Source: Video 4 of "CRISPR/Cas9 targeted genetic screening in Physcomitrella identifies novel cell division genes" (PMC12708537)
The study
The authors pick moss genes of unknown function, mainly because they are co-expressed with known mitotic genes, and test them by CRISPR/Cas9 mutation, inducible RNAi and fluorescent tagging with live imaging.

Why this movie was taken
It compares dividing moss cells with and without knockdown of one candidate, LACH. Rows, top to bottom: GH, the control line; LACH 5'UTR, RNAi against the 5' untranslated region; LACH exon, RNAi against an exon. RNAi was induced with 1 µM β-estradiol in the medium 5–6 days before observation. Columns: microtubules (MTs, GFP-α-tubulin, green), chromosomes (histone H2B-mRFP, magenta) and merged. Spinning-disk confocal; a Z-stack (5 µm in 2.5 µm steps) every 2 min, best focal plane shown. The printed clock runs from -2 to 34 min; its zero is not defined in the caption, but is nuclear envelope breakdown in a similar figure. The middle row is blank in the last frame. Scale bar 10 µm.

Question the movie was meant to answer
How do microtubules and chromosomes behave during division in each RNAi line compared with the control, and when?

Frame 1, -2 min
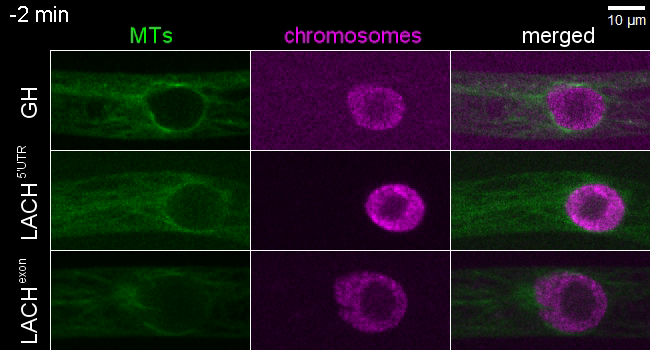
These moss cells, apparently filamentous protonemal cells, are about to build a spindle without centrosomes. In such cells, other work shows that microtubules nucleate around the nucleus in prophase, invade the nuclear space when the envelope breaks down, capture kinetochores and align the chromosomes. After the sister chromatids separate, the phragmoplast, an array of microtubules between the daughter nuclei, guides vesicles that build the new cell plate, expanding outward to the side walls. Knocking down LACH asks which of these steps, if any, needs its product. RNAi leaves time for residual protein to persist, so two independent target sequences help separate a LACH effect from an off-target one.

All three cells still have a closed nucleus: GFP-tubulin is excluded from it, and H2B fills a rounded nucleus around a darker region, probably the nucleolus, without resolved chromosomes. This fits prophase just before envelope breakdown. Microtubules run mostly along the cell's long axis and gather at the nuclear surface, most clearly in the control. In the LACH exon cell they converge beside one side of the nucleus, where its outline is indented, perhaps because they press on it. With one cell per line, and tubulin and H2B brightness differing between them, none of this is yet a knockdown phenotype.

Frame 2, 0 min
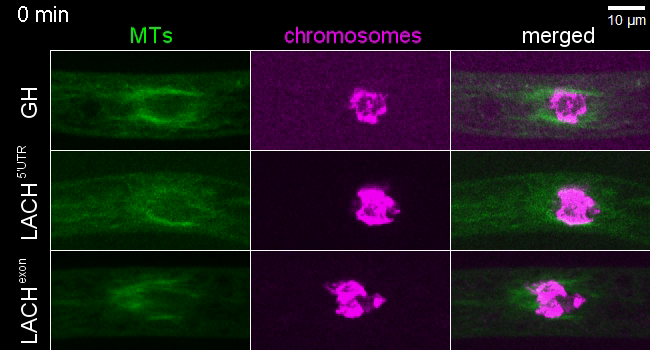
All three cells have passed through nuclear envelope breakdown within these two minutes, supporting the reading of clock zero. The smooth, evenly filled H2B nucleus has given way to a smaller, brighter, ragged chromosome mass, and the tubulin-free disc has become smaller and less dark. Chromatin that lined the envelope has lost that support and drawn inward while condensing, and spindle microtubules pushing in probably help to gather it.

The perinuclear microtubules are becoming a prometaphase spindle. In the control, bundles along both flanks enclose the chromosomes; the LACH 5'UTR cell has a similar but fainter cage. In the LACH exon cell, microtubules still fan mainly from the side where they converged earlier, and one chromosome clump lies apart on the opposite side, perhaps not yet captured. Such scatter can be normal this early, and part of the spindle may be out of focus. Neither knockdown has stopped envelope breakdown or chromosome condensation.

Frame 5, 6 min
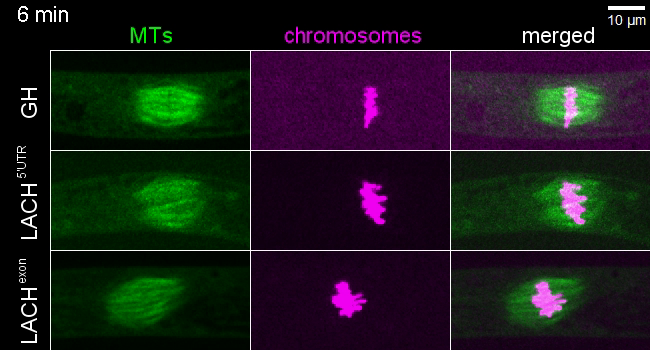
All three cells have built a bipolar spindle without centrosomes, and the control has brought its chromosomes to metaphase alignment. The nuclear space filled with microtubules within about 2 min of envelope breakdown. Control bundles already formed a blunt-ended barrel by 2 min and have only begun to taper at the poles by 6 min, while H2B narrowed to a plate about 4 µm thick across the spindle. Balanced kinetochore pulling and pushing on chromosome arms probably produce this alignment.

The LACH exon cell recovered its outlying chromosome clump by 2 min and is no longer one-sided, so its earlier asymmetry was transient. Both knockdown cells, however, keep a broader, ragged chromosome mass, about 6 µm (5'UTR) and 8 µm (exon) thick, with projections along the spindle, and the exon cell's is no tighter than at 4 min. Their spindles also lie oblique to the cell axis, more clearly in the exon cell. This could mean slower or less stable congression, but a tilted plate sectioned optically also looks wider, and single cells vary. Spindle assembly itself is not blocked.

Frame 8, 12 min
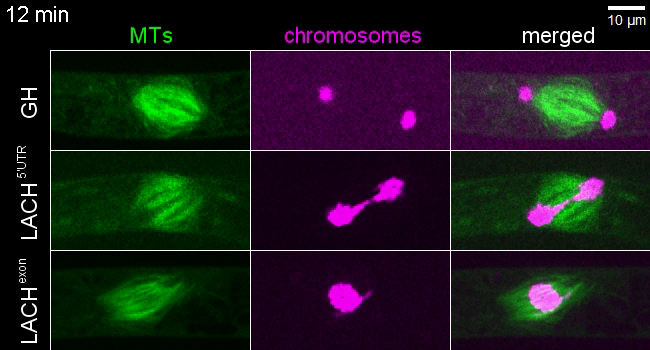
The control cell has completed anaphase, while both LACH knockdown cells lag slightly and one shows a segregation defect. Control sister chromatids separate between 8 and 10 min, then move from about 18 to 23 µm apart as compact masses with no visible chromatin between them. Their kinetochore fibres have presumably shortened, and the remaining interzone microtubules widen at mid-spindle, an early phragmoplast.

The LACH 5'UTR cell tightened its plate to about 5 µm by 8 min, so congression was delayed rather than blocked. The exon cell improved less: its plate is still about 6 µm thick and bulges to one side at 10 min. In each, the plate next became a broad, rounded mass while the spindle kept its length, which fits incipient anaphase better than a spindle turned end-on. The 5'UTR cell may therefore have begun anaphase by 10 min, barely behind the control. By 12 min it pulls two masses apart, but a continuous H2B bridge joins them; the exon cell remains unseparated, with one projecting arm. Force generation therefore works, but sisters may stay linked by unresolved DNA or cohesion, or lag through faulty kinetochore attachment. These images cannot distinguish these causes.

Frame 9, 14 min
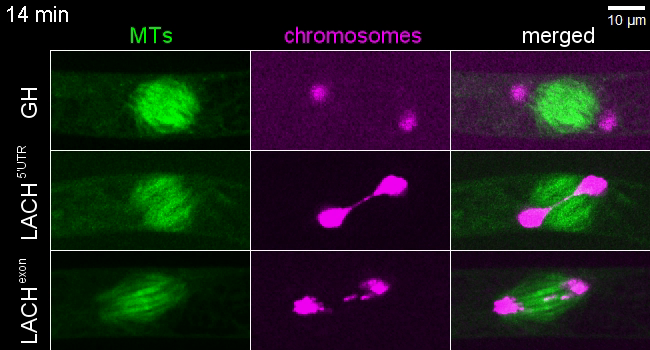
The LACH exon cell has now entered anaphase, its daughters first seen apart at 14 min, two frames after the control's. They are already about 19 µm apart, similar to the control's first separation step, so pulling force looks intact. Segregation is not clean, though: discrete, elongated chromatin pieces lie along spindle bundles nearer one daughter, and the other trails a short arm. These may be lagging chromatids, or a bridge partly out of focus.

The 5'UTR cell's bridge has thinned to a thread as its masses move to about 18 µm apart. Both masses taper toward it, suggesting that it is under tension and that some sister DNA is still joined. Defects with both RNAi targets make an off-target cause less likely, but each is a single cell.

The control's interzone microtubules have rearranged into a compact, rounded array clear of both daughters, a maturing phragmoplast. Its H2B masses look dimmer and softer-edged, from early decondensation or focus drift. The 5'UTR cell is assembling a similar array around its bridge.

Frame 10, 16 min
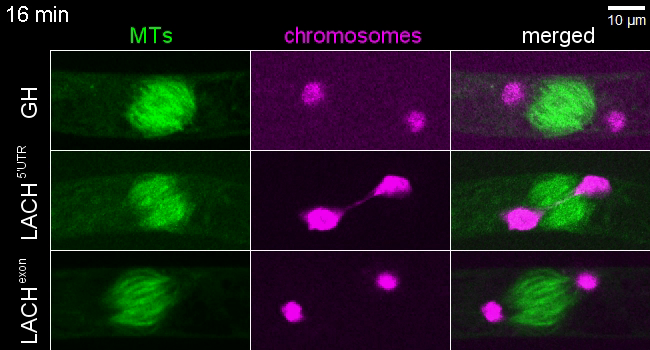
The LACH exon cell seems to have resolved its segregation defect: the stray chromatin pieces and trailing arm are gone from the interzone, and two compact H2B masses now lie about 27 µm apart, up from 19 µm. Lagging chromatids pulled in late by their kinetochore fibres would explain this better than a lasting bridge, although thin chromatin could lie out of focus. In other moss knockdowns, lagging chromosomes that cleared within 4 min did not disturb cytokinesis (PMC6433463). Its interzone microtubules now bow outward and have cleared the daughters, as the control's had by 14 min, so phragmoplast formation follows the delayed anaphase.

The LACH 5'UTR cell remains tethered. Its masses gain only about 3 µm, to 21 µm, while the bridge lengthens and dims, consistent with stretching. Its phragmoplast is notched where the bridge enters and leaves, although the middle is filled nearly evenly, so the chromatin may exclude some microtubules and could obstruct the cell plate.

The control's daughters reach about 29 µm apart, and its phragmoplast changes little. The two knockdown cells thus share late, imperfect segregation but differ in outcome.

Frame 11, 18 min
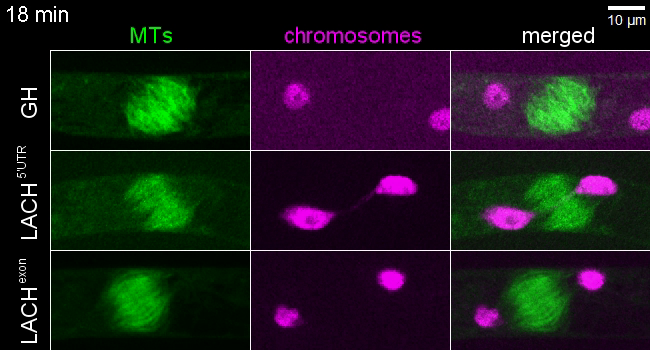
The control cell has moved from spindle-driven separation into telophase. Its daughters jump from about 29 to 40 µm apart while the phragmoplast stays put, so the nuclei themselves are probably being carried away, perhaps by motors on cytoplasmic microtubules. The nuclei have enlarged, and at least one shows a darker centre, consistent with chromatin decondensing around a returning nucleolus.

The LACH 5'UTR cell is also rebuilding nuclei while its chromatin is still linked. Its daughters reach about 25 µm apart, and one has a dark, nucleolus-like spot, yet that same nucleus is drawn out toward the bridge. The bridge is fainter but can still be followed from one nucleus to the other, so it is thinning rather than parted. The phragmoplast keeps a notch at either end of the bridge, with microtubules filling its middle, so neither mitotic exit nor phragmoplast growth has waited for the bridge to clear.

The LACH exon cell's daughters, about 30 µm apart, stay compact, one slightly lobed. Its phragmoplast has rounded up as the control's did at 14 min, and no chromatin reappears in it, supporting a resolved defect.

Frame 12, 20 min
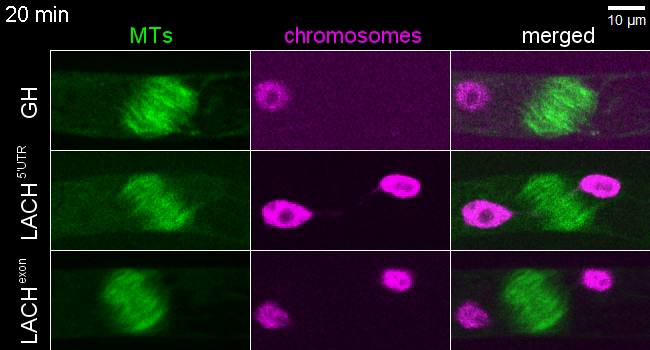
The LACH 5'UTR cell's chromatin bridge is being drawn thinner, and whether it still holds is unclear. A faint thread leaves each nucleus, and H2B falls to background only over about 3 µm between them, inside the phragmoplast. The two threads no longer point along a single line, so the strand has either bent there or parted; the middle could equally be out of focus or too thin to detect. The daughters move from about 25 to 32 µm apart, a larger step than before, as expected from a yielding tether or from the start of nuclear transport. Both nuclei now show a dark, nucleolus-like spot, while one still tapers toward its thread. The notches in the phragmoplast are less distinct, so microtubules may be filling the space the chromatin occupied.

The LACH exon cell's daughters reach about 35 µm apart, and their H2B is dimmer and broader, suggesting early decondensation, behind the control. The visible control nucleus has become larger and ring-like around its probable nucleolus; its sister has left the field. The control phragmoplast barely widens, but fine microtubules now run from its edge toward the cortex.

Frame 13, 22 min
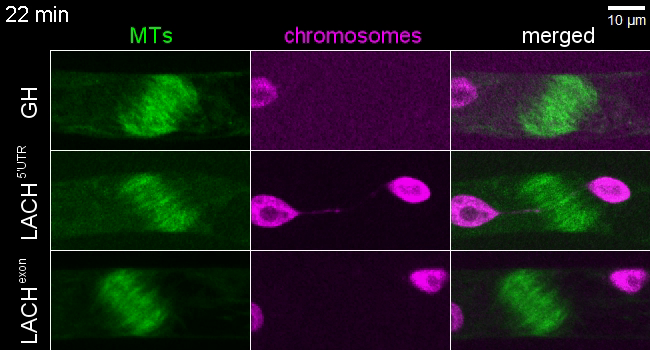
The LACH 5'UTR cell's chromatin bridge still joins the two nuclei: a brighter thread from one nucleus meets a faint, curved strand from the other, and weak H2B signal spans the stretch between them. The daughters move from about 32 to 38 µm apart, and both nuclei are drawn to points at the thread, suggesting that migration is stretching a persistent tether. The strand bends within the phragmoplast, where microtubules or the growing cell plate may be holding it.

The LACH exon cell has begun rapid nuclear migration: its daughters jump from about 35 to at least 47 µm apart, as the control's did between 16 and 18 min, so it remains roughly 4 min behind. The better-seen nucleus now has a nucleolus-like spot and a tapered trailing side, but no visible thread, so drag during transport could explain its shape.

Both knockdown phragmoplasts narrow along their microtubules while widening across the cell, so they continue to mature.

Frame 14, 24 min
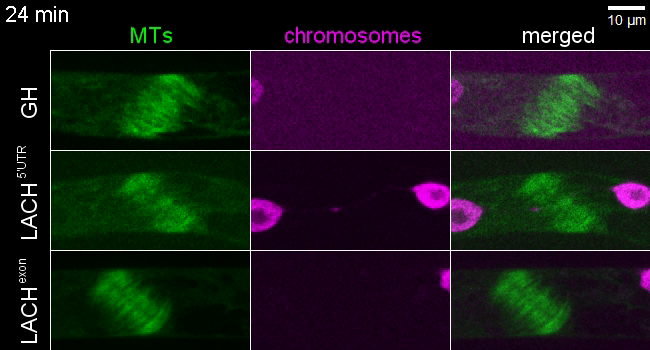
The LACH 5'UTR cell's nuclei have entered fast migration, moving from about 38 to at least 46 µm apart, and their chromatin tether is stretched to near the detection limit without clearly breaking. The stretch that was bright at 22 min has faded, leaving a small H2B bead beside the phragmoplast at the same place where that stretch ended. Very faint H2B can still be followed from the bead to both nuclei, across the division plane. The nucleus nearer the bead has rounded up, losing most of its point, so tension on that side may have eased, perhaps because the strand paid out rather than snapped.

This cell's phragmoplast has opened a gap between two lobes, ahead of the control and exon cells, whose centres remain filled. The gap lies about 2 µm to one side of the tether, which itself crosses a strip that still holds microtubules, so the gap looks more like early clearing as a cell plate matures than exclusion by chromatin.

The LACH exon nuclei keep migrating out of view, with no chromatin left between them.

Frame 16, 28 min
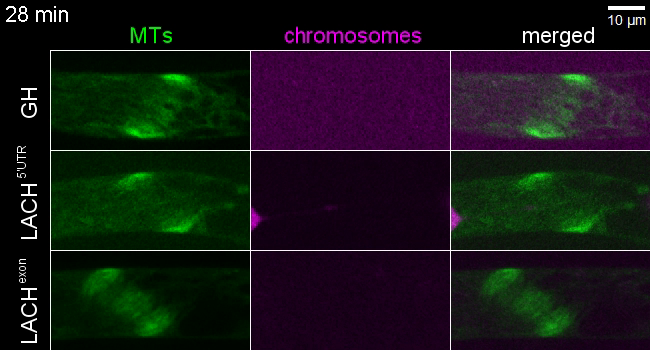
The phragmoplast reaches the side walls in the control and LACH 5'UTR cells. In each, its microtubules disappear from the middle and persist as bright patches at the cortex. In other plant cells this marks a plate that has matured centrally while vesicle delivery continues at its edge; the plate itself is unlabelled here. The exon phragmoplast, still filled at 26 min, is only now opening gaps, with a central remnant between two outer lobes, so it trails slightly. Neither knockdown blocks phragmoplast expansion.

The control's central clearing resembles the gap the 5'UTR cell opened at 24 min, which fits ordinary maturation, though the 5'UTR cell cleared earlier despite later anaphase.

The 5'UTR cell's tether outlasts most of the central phragmoplast. At 26 min faint H2B spots still lie beyond the division plane, in line with the bead and with the nucleus on that far side. By 28 min a thread joins the bead only to its own nucleus, which is pointed again, and fades a few micrometres short of the plane. The tether may have parted between these frames, perhaps cut by the plate, but the bead is blurred at 28 min, so focus could also hide the rest.

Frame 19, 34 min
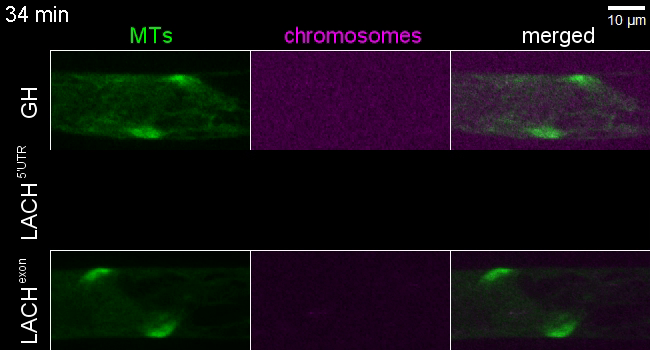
The control and LACH exon cells are in the last stage of cytokinesis: their phragmoplasts shrink to compact patches at the side walls, where the last vesicles would join the still unlabelled plate to the parent wall. The exon cell's central remnant frays at 30 min and is nearly gone by 32 min, so it has almost caught up with the control despite its late anaphase.

The LACH 5'UTR cell, followed only to 32 min, also keeps just thin cortical patches. At 30 min its H2B thread runs from the nucleus through the bead to about the division plane; by 32 min the bead is lost, the thread is fainter and ends about 5 µm nearer the nucleus, which is blunter. This fits slackening or retraction, though focus could contribute, and whether the plate cut the tether stays open. So does whether a plate formed: in other moss knockdowns, chromosomes left in the midzone for longer than about 4 min nearly always prevented plate formation, although phragmoplast-like arrays still formed (PMC6433463).

All three division planes are oblique, as is normal in caulonemal filaments, so tilt alone was weak evidence of a defect. In these single cells, knockdown goes with slower alignment and impaired sister separation, while phragmoplast expansion continues.

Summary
Moss cells build a bipolar spindle without centrosomes, align and separate sister chromatids, then use a phragmoplast to guide cell plate assembly. All three cells lost the nuclear envelope between -2 and 0 min, and microtubules filled the nuclear space within about 2 min. The control formed a metaphase plate by 6 min and separated its sisters cleanly between 8 and 10 min. Its nuclei decondensed and moved rapidly apart between 16 and 18 min, and its phragmoplast cleared centrally by 28 min, leaving cortical patches by 34 min.

Both LACH RNAi cells built spindles but aligned chromosomes more slowly, with separated daughters first seen at 12 min (5'UTR) and 14 min (exon). The 5'UTR daughters stayed joined by an H2B bridge that thinned as the nuclei moved apart and could be followed between them until 24 min. The exon cell's stray chromatin left the interzone by 16 min. Both knockdown phragmoplasts expanded to the side walls, although the cell plate itself was never labelled.

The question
The movie answers this partly. It shows the order and timing in each example cell clearly, and supports envelope breakdown as time zero. Microtubules form spindles and phragmoplasts in all three lines. The differences lie mainly in chromosomes: a tight plate at 6 min in the control and 8 min in 5'UTR, but never as tight in the exon cell, whose plate is still about 6 µm thick at 10 min. Separated daughters are seen at 10, 12 and 14 min. The 12 min frame shows the 5'UTR bridge and the exon cell still unseparated; stray exon chromatin appears at 14 min, and the bridge persists at 18, 22 and 24 min. The lags of one and two frames are small: a SpinMi-tagged cell elsewhere in this study still has a metaphase-like spindle at 12 min. One cell per line, 2 min sampling and a shallow stack cannot establish frequency, average delay or LACH's molecular role.

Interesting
1. The bridge crosses the division plane for at least 12 min, yet the phragmoplast expands around it and clears as in the control. In moss kinetochore knockdowns, chromosomes left in the midzone beyond about 4 min blocked plate formation in 96% of cells, though phragmoplast-like arrays still formed (PMC6433463); yeast and human cells delay abscission at bridges (PMC12577367). A thin thread may obstruct less than a whole chromosome, or this plate may have failed unseen. I am fairly sure of microtubule notches where the bridge enters and leaves (16–18 min); the gap at 24 min lies beside the tether. A cell plate dye with H2B in many bridged cells would show whether a plate forms and cuts chromatin.

2. Nuclear migration appears to stretch the tether: nuclei become pointed and the strand thins as separation grows from about 25 to at least 46 µm (18–24 min). This is moderately certain, as focus affects thread brightness. Laser-cutting the bridge should make nuclei recoil or round up; blocking nuclear transport should reduce stretching.

3. Both knockdown cells align late, then separate with defects. A spindle checkpoint may sense poor attachment but miss linked DNA. Confidence is low with single cells and lags this short. Kinetochore and Mad2 imaging, checkpoint depletion, and comparison with topoisomerase II inhibition would separate attachment faults from unresolved DNA.

